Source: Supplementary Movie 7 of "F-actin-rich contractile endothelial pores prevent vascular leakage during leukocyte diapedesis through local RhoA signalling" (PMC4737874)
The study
The authors ask how the endothelium, the cell layer lining blood vessels, behaves as a barrier while leukocytes cross it, and test the part played by the small GTPase RhoA, using cultured human umbilical vein endothelial cells (HUVECs) and mice.

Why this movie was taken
It is part of the characterisation of the DORA RhoA biosensor, a single-chain FRET sensor, in HUVECs treated with thrombin (1 U per ml). No leukocytes are mentioned for this test. The single panel shows the Venus/Cer3 emission ratio (labelled YFP/CFP) in false colour; the bar runs from 1.00 to 2.05, with blue for low (basal) and red for high RhoA activity. Background pixels were masked in the analysis. Wide-field epifluorescence, 40x oil objective, both emissions recorded simultaneously. The printed clock runs from 00:00 to 05:00 min; the caption gives 0.3 s per frame, but the file holds about 302 distinct frames, nearer 1 s each. The moment of thrombin addition is not stated, and no scale bar is visible.

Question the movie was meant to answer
Does the sensor ratio change in thrombin-treated endothelial cells, and if so when, where and for how long?

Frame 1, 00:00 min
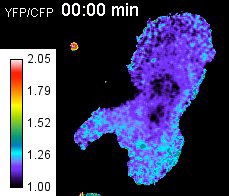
The subject is a human umbilical vein endothelial cell, probably a single one, spread into a broad lobe at one end and a second lobe with a side extension at the other. It carries the DORA RhoA sensor; any neighbours without the sensor would be invisible here, so its junctions cannot be judged.

RhoA is a molecular switch: exchange factors (GEFs) load it with GTP, and GAPs promote hydrolysis back to the GDP form. In the sensor, active RhoA binds a linked effector domain, which raises FRET and therefore the Venus/Cer3 ratio. In other endothelial work, thrombin cleaves the receptor PAR1, which acts through G12/13 and RhoGEFs to activate RhoA. ROCK then promotes myosin light-chain phosphorylation, actomyosin tension and gaps between cells. The experiment asks how quickly, where and for how long RhoA switches on.

At this moment RhoA activity is low, as expected of a resting cell: most of the cell reads about 1.1 to 1.3. The ratio is slightly higher in the lower lobe, the side extension and parts of the margin, and lowest in patches near the cell centre, probably around the nucleus. These differences need not mean regional RhoA activity. A cell carrying the study's non-responding sensor also shows slightly raised rims, and low patches that mostly overlie its brightest perinuclear sensor. Whether thrombin is already present is unknown.

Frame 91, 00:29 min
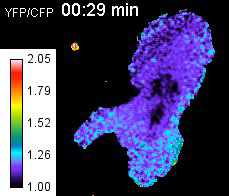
RhoA stays at its resting level for these first 29 seconds, so GEF loading and GAP-driven hydrolysis appear to remain near balance. Most of the cell still reads about 1.1 to 1.3, and the central perinuclear patches remain lowest. The average even drifts down slightly, by less than one per cent, the opposite of a cell-wide thrombin response.

The outer flank of the lower lobe keeps the small lead it had at the start, averaging about 1.26 against about 1.21 inside the lobe. Single frames there flicker by a few hundredths, but the flank does not climb. It could be a small resting zone of RhoA activity, as other cells show at moving edges. A weakly raised rim also appears with the study's non-responding sensor, however, so part of this bias may be ratio noise in thin cytoplasm.

The outline is almost unchanged, with no contraction. Either thrombin has not yet been added or its signal has not yet reached RhoA; this interval cannot tell which.

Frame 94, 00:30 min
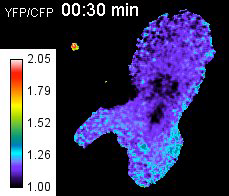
RhoA stays at its resting level across this one-second step: most of the cell still reads about 1.1 to 1.3, the perinuclear patches remain lowest, and the outline neither retracts nor spreads. The cell shows no sign of a thrombin response yet.

The outer flank of the lower lobe is still slightly above its surroundings, averaging about 1.25, but several of the higher readings at its rim have gone. A loss that fast at single points favours ratio noise in thin cytoplasm over RhoA switching off; at most, a weak, steady regional bias in RhoA activity remains. The speckles across the upper lobe also rearrange without direction. Averaged over a region, this flicker amounts to only about 0.01 to 0.02, which sets the size of change a real response would have to exceed, and outlast.

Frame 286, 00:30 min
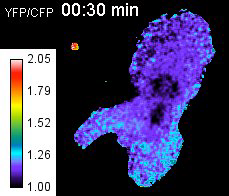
Thrombin now enters the experiment: the movie's own title card announces 1 U per ml at clock 00:30, so the first 30 seconds were most likely the untreated baseline. This settles the earlier notes' doubt: the flat ratio until now reflects resting RhoA turnover, not a delayed response to thrombin.

RhoA has not visibly responded yet. Most of the cell still reads about 1.1 to 1.25, the presumed nuclear region stays lowest, and the outline shows no contraction. The lower lobe and side extension carry slightly more readings near 1.26, but the raised patch on the outer flank is no stronger, so this is within the flicker seen before.

A lag is expected, because thrombin must reach the cell and cleave PAR1, and G12/13 must then engage RhoGEFs before GTP-loaded RhoA accumulates. The clock has not advanced, so this frame gives the starting point for timing that lag, though the exact moment of mixing is not shown.

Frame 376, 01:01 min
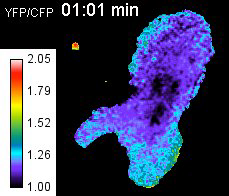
RhoA now begins to switch on, at the cell's periphery. It stays near baseline for about 25 seconds after the thrombin card; then, between roughly 00:56 and 01:01, the ratio rises along the flank of the upper lobe on the side-extension side, from about 1.1 to 1.25-1.4, and over much of the lower lobe, whose outer rim reaches about 1.5-1.6. Neighbouring pixels rise together in separate regions, unlike the earlier scattered flicker, although only persistence will confirm a response.

The delay fits mixing plus PAR1 cleavage and G12/13-RhoGEF signalling, so GEF loading probably now outpaces GAPs near the plasma membrane. The centre, including the presumed nuclear region, stays low, perhaps because thick cytoplasm dilutes a membrane signal with inactive sensor. A focus shift during addition could also affect thin edges. The lower-lobe flank was already slightly raised, so its weak bias may mark a site primed for activation. The cell has not visibly contracted, so any RhoA rise precedes gross shape change.

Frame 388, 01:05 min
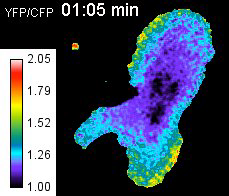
RhoA activation is now a sustained response: the ratio climbs step by step over these four seconds, where the baseline only flickered. The upper lobe's rim on the side-extension side rises from about 1.1-1.35 to 1.3-1.55, and the outer flank of the lower lobe from about 1.25-1.5 to 1.4-1.7. The opposite upper margin and the side extension follow more weakly, to about 1.2-1.4. This coordinated rise makes the focus shift raised earlier a less likely explanation, and a cell with the study's non-responding sensor shows no such rise with thrombin.

The raised band also widens inward, while the perinuclear region stays low. GEF loading is probably outrunning GAPs at the membrane, with active RhoA or its GEFs perhaps spreading inward. Alternatively, RhoA may switch on everywhere at once, and thin regions, richer in membrane per volume, cross the visible threshold first. Thickness may also contribute to the unequal margins, as may local GEF supply.

The outline still shows no clear retraction, so RhoA signalling continues to lead any gross contraction.

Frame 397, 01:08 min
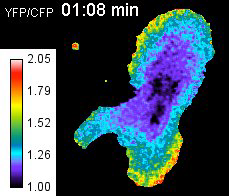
RhoA activation is still building, with no sign yet that GAP-driven hydrolysis has caught up: both leading flanks gain about 0.04 per second. Over these three seconds the outer flank of the lower lobe climbs to about 1.5-1.9 and the upper lobe's rim to about 1.4-1.7. The weaker regions follow: the opposite upper margin and the side extension now reach roughly 1.25-1.45, with higher points at the extension's tip. Active RhoA now marks most of the periphery, as expected if thrombin reaches receptors all around the cell, although the early-responding flanks keep their lead.

The concave margin between the upper lobe and the side extension is informative because it stays near 1.16. Being at an edge is therefore not enough to raise the ratio strongly. This margin lies close to the presumed nucleus, so thick cytoplasm may dilute the membrane signal there; alternatively, active RhoGEFs may be concentrated in the spread lobes. The centre barely changes, and the inward widening cannot yet separate spreading from a graded simultaneous rise. The cell has still not visibly retracted.

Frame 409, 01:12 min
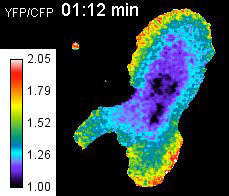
RhoA activation keeps building and now takes in more of the cell body, about 14 seconds after it began. The upper lobe's leading rim reaches about 1.5-1.8 and the lower flank about 1.55-2.0, with scattered points at the top of the scale. Both gain about 0.1 in these four seconds, so the lower flank keeps its lead. Their climb eases together, from about 0.04 to 0.025 per second, so GAPs are probably beginning to offset GEF loading.

The slower regions also rise: the side extension and opposite upper margin reach about 1.3-1.6, and much of the lower lobe's interior about 1.35-1.55. The cytoplasm well inside the lobes left its baseline only two to three seconds after the rims, and it rises while the rims are still rising. A graded, near-simultaneous activation therefore explains the inward widening at least as well as spread from the edge.

The perinuclear patches still read about 1.0-1.1. They were low before thrombin, and similar patches lie mostly over bright perinuclear sensor when it cannot respond, so their darkness alone does not show where RhoA is inactive. The outline still holds without clear retraction.

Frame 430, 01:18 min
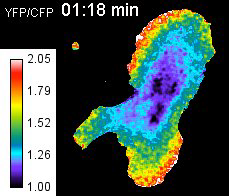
RhoA activation still strengthens, about 20 seconds after it began, but more slowly everywhere, so GAP-driven hydrolysis is probably catching up with GEF loading. The upper lobe's leading rim climbs to about 1.6-2.0, averaging 1.78, and the lower flank averages 1.84. Their gain falls from about 0.025 per second to 0.01 or less by the end of these six seconds. Points at the top of the scale more than double but cover only about two per cent of the cell, so the display limit can hide little of this slowing. Saturation of the sensor itself remains possible at the rims.

The slower regions are also still rising: the opposite upper margin, the side extension and much of the lower lobe's interior now read about 1.4-1.65. The low central zone shrinks from several sides at once, which again favours graded activation over a single inward wave, while the perinuclear patches remain near 1.0-1.15.

The long outer margin beside the nucleus reaches about 1.25-1.5, yet the concave margin opposite averages only 1.2. Closeness to the nucleus alone therefore does not explain that quiet edge; local thickness or GEF supply probably differs there. The cell still shows no clear retraction.

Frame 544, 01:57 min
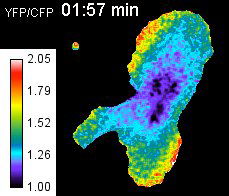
RhoA activation passes its peak in this interval and begins to decline, so GAP-driven hydrolysis now outpaces GEF loading over the whole cell. Activity holds a broad maximum from about 01:20 to 01:35, roughly half a minute after onset. By 01:57 every region, including the perinuclear cytoplasm, still keeps about 70-85% of its rise: the upper lobe's rim reads about 1.5-1.85, the lower flank about 1.55-1.85, and the opposite margin, side extension and lower-lobe interior about 1.3-1.5. So even a decline suggests a signal fading everywhere at once, with the flanks strongest mainly because they peaked higher. PAR1 desensitisation, known from other work, could cause it.

The interior runs slightly late: most deeper cytoplasm reaches half its rise about three to five seconds after the nearest rim and peaks several seconds later. Onset was nearly simultaneous, so limited inward spread of active RhoA, or slower activation where membrane is scarce, could add that lag.

The cell now begins to draw in. The long outer margin moves inward, and the bay between the side extension and lower lobe deepens faster than before, while the extension's tip stays put. The losses are small, about 2% of the upper lobe's width and 3% of the lower lobe's, and fit RhoA-driven actomyosin tension, which is not measured here. Dim membrane dropping below the background mask could contribute.

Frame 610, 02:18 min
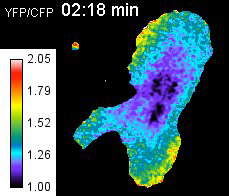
RhoA activity keeps declining throughout the cell, so GAP-driven hydrolysis still exceeds GEF loading, though only modestly: the fall is gradual over these 21 seconds. The upper lobe's rim drops from about 1.5-1.85 to 1.4-1.75 and the lower flank from about 1.55-1.85 to 1.5-1.75, apart from a few high edge points. The opposite upper margin, side extension and lower-lobe interior sink to about 1.25-1.45. The low zone extends farther into the upper lobe, and the active bands narrow toward the edge.

Measured against its own peak, each region has decayed to a similar degree. The two flanks keep about 62-65% of their rise, the side extension and lower-lobe interior just under 60%, and the opposite upper margin, the fastest to fall, still about half. The flanks thus remain strongest mostly because they peaked higher. A common loss of GEF drive probably dominates, with at most a small local difference in GEFs or GAPs.

The slow narrowing continues: both lobes lose another one to two per cent of their width, and the bay beside the side extension deepens. Contraction lagging the RhoA rise is a plausible reading, but this sensor does not report tension.

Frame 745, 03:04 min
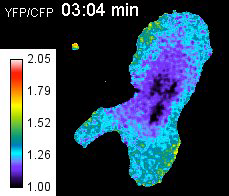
RhoA keeps returning toward rest across the cell, continuing the decline already under way, as GAP-driven hydrolysis exceeds GEF loading. The lower flank falls from about 1.5-1.75 to 1.3-1.55 and the upper lobe's rim from about 1.4-1.75 to 1.25-1.5, where the last patches near 1.6 fade after about 02:50.

The opposite upper margin (about 1.2-1.35), lower-lobe interior and side extension (both about 1.2-1.4) are all still raised. Strong and weak regions alike now keep roughly 30-45% of their rise, the side extension slightly more than the flanks. This again points to a shared decay rather than lasting GEF drive at the flanks.

Activation took roughly half a minute to peak, but its decline took about another minute to reach half and has lasted some 90 seconds without finishing. Receptor desensitisation with gradual loss of GEF activity probably sets that slower pace, although the sensor's own release kinetics may contribute.

The cell keeps narrowing as the RhoA pulse fades: its visible footprint is about 4% smaller than just before the response. The outer margin and the bay beside the side extension move in, while the upper lobe's active rim and the extension's tip stay put. In porcine endothelial cells, ROCK-dependent myosin phosphorylation and peripheral actin bundles are present 3 min after thrombin (PMC10717653), so a lagging contraction is plausible.

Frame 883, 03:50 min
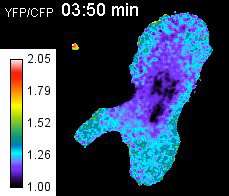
RhoA has now lost most of its thrombin-induced activity, with GAP-driven hydrolysis bringing the two strongest sites down toward the rest of the cell. Both decline gradually: the upper lobe's rim averages about 1.33 at 03:26 and 1.29 by 03:50, and the lower flank about 1.33, little different from the lobe's interior at 1.29. The convergence fits a common decay and gives no sign of lasting RhoGEF drive at the flanks.

The lower flank has fallen furthest, keeping only about 15% of its rise, while the upper lobe's margins and the lower-lobe interior keep about a quarter. The side extension barely falls and keeps almost 40%, so a weak RhoA signal may persist there, or its thin cytoplasm may bias the ratio.

No washout is indicated, so the cell has probably stopped responding despite thrombin still being present. In other work, PAR1 is cleaved only once, and beta-arrestin-1 then uncouples the thrombin-activated receptor from its G proteins (PMC13091039); this would produce such a pulse.

The cell is still drawing in slowly: its footprint is now about 6% below its pre-response size, mostly from the outer margin and the bay beside the side extension. Faint specks just outside the outer margin suggest dim membrane there, so part of the loss may be thinning rather than retraction.

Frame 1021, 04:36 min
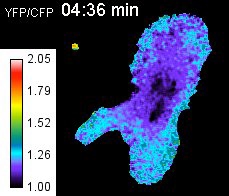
RhoA settles onto a low plateau, so GEF loading and GAP-driven hydrolysis are probably near balance again, about three and a half minutes after activation began. From about 04:08 the ratio no longer falls appreciably, and the cell keeps about a fifth of its rise. The upper lobe's rim averages 1.24 and the lower flank 1.30, the latter still highest, as it was before thrombin. The side extension averages 1.28 against about 1.18 at rest and keeps about a third of its rise, so weak RhoA activity may persist there; drift in the ratio could also leave a small offset.

The visible footprint reaches its smallest near 04:15, about 10% below its pre-response size, and then partly recovers. A small dip and rebound in the ratio accompany this step, so a brief focus change probably exaggerates it. The slower narrowing of both lobes remains.

After about 04:26 the long outer margin beside the perinuclear region becomes ragged and pushes out a small bulge near the lower lobe. With RhoA low again, Rac-driven protrusion is possible, since Rac1 activation helps endothelial barriers recover after thrombin (PMC4254100), but Rac is not measured here and that recovery was in monolayers. Dim membrane rising above the background mask could look the same.

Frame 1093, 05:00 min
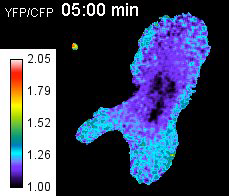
RhoA holds slightly above its resting level for these last 24 seconds, so GEF loading and GAP-driven hydrolysis appear balanced. Most of the upper lobe reads about 1.1-1.3, and the lower lobe and side extension about 1.2-1.35, with only flicker around those values.

The small bulge on the long outer margin shrinks but does not vanish: at 05:00 the edge there still stands farther out than at 04:15. Its rim carries scattered readings near 1.5 that come and go from frame to frame, so they do not show steady RhoA activity. Small protrusion of the margin remains possible, but dim membrane at the mask limit could produce the same thing, and neither points to Rac specifically.

Overall, this cell gives one RhoA pulse: onset about 27 seconds after the thrombin card, a maximum about 50-65 seconds after it, strongest at the spread flanks, and a decline of about four fifths within three minutes of the peak. The decay is similar in strong and weak regions, and a slow narrowing of both lobes begins only after RhoA has risen. The study's non-responding sensor stays flat with thrombin, which supports a real RhoA response, but one cell without a vehicle control cannot exclude a contribution from the addition itself.

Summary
RhoA cycles between an active GTP-bound and an inactive GDP-bound form: GEFs load it with GTP and GAPs promote hydrolysis. From 00:00 to about 00:57 this endothelial cell stayed near rest, at about 1.1-1.3, including some 27 seconds after the 00:30 thrombin card. RhoA then switched on, first at the spread flanks (01:01). By 01:12 the flanks averaged about 1.65-1.75, and activity held a broad maximum from about 01:20 to 01:35, averaging about 1.8 there. The lobe interiors and side extension followed more weakly and a few seconds later, and the perinuclear region rose least. Activity then fell by similar fractions everywhere: it was halved by about 02:30, at roughly 40% of its rise at 03:04, and about 20% above rest on the same scale at 04:36-05:00.

In other endothelial work, thrombin acts through PAR1, G12/13 and RhoGEFs, and RhoA-ROCK signalling raises actomyosin tension. Receptor desensitisation probably ends the pulse, but neither it nor tension is measured here. The cell also narrowed slowly after RhoA rose, losing about 9% of its footprint by the end, without gross collapse.

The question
Yes for this cell: the ratio rises after thrombin is announced. Onset falls at about 00:57-00:58, the maximum comes 50-65 seconds after the card, and about four fifths of the rise is lost in the next three minutes. The rise is strongest at the upper lobe's flank facing the side extension (about 58% above rest) and the lower lobe's outer flank (about 49%). It is weak at the concave margin (about 10%) and in the perinuclear region (6-8%). Frames 00:00, 01:01, 01:12, 03:04 and 05:00 show this. Other endothelial cells given 1 U per ml thrombin also showed mainly peripheral RhoA activation, peaking near 40 seconds and returning to base in 10-15 minutes (PMC4857094).

The movie answers when, where and how long clearly for one cell, but only partly answers whether thrombin causes it. The study's companion movie of a non-responding sensor stays flat with thrombin, which argues against a general ratio artefact. There is no vehicle control, and the exact mixing time is unknown.

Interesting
First, the narrowing is uneven and late. Between about 01:12 and 05:00 the outer margin and the bay beside the side extension draw in, while the extension's tip and the upper lobe's active rim barely move; the upper lobe loses about 8% of its width and the lower lobe about 16%. Slow contraction lagging the RhoA pulse could explain this. Confidence is moderate, because slight drift preceded thrombin and dimming at the mask limit also shrinks the outline. A membrane marker with and without ROCK inhibition would test it.

Second, the lower flank was slightly raised at rest and responded early, but the upper flank was not raised and responded at least as strongly. Resting bias therefore does not predict response, and part of it also appears with the non-responding sensor. Local RhoGEFs or thickness might set the response. The regional difference is fairly certain, its cause is not. Imaging a RhoGEF with a volume marker would help.

Third, the rise took about half a minute but decay took minutes with no washout indicated, and strong and weak regions decayed by similar fractions, apart from the side extension, which kept about a third of its rise. That suggests one shared shut-off, plausibly PAR1 desensitisation, rather than separate local GAPs. A second thrombin dose, compared with a different RhoA activator, would test it.

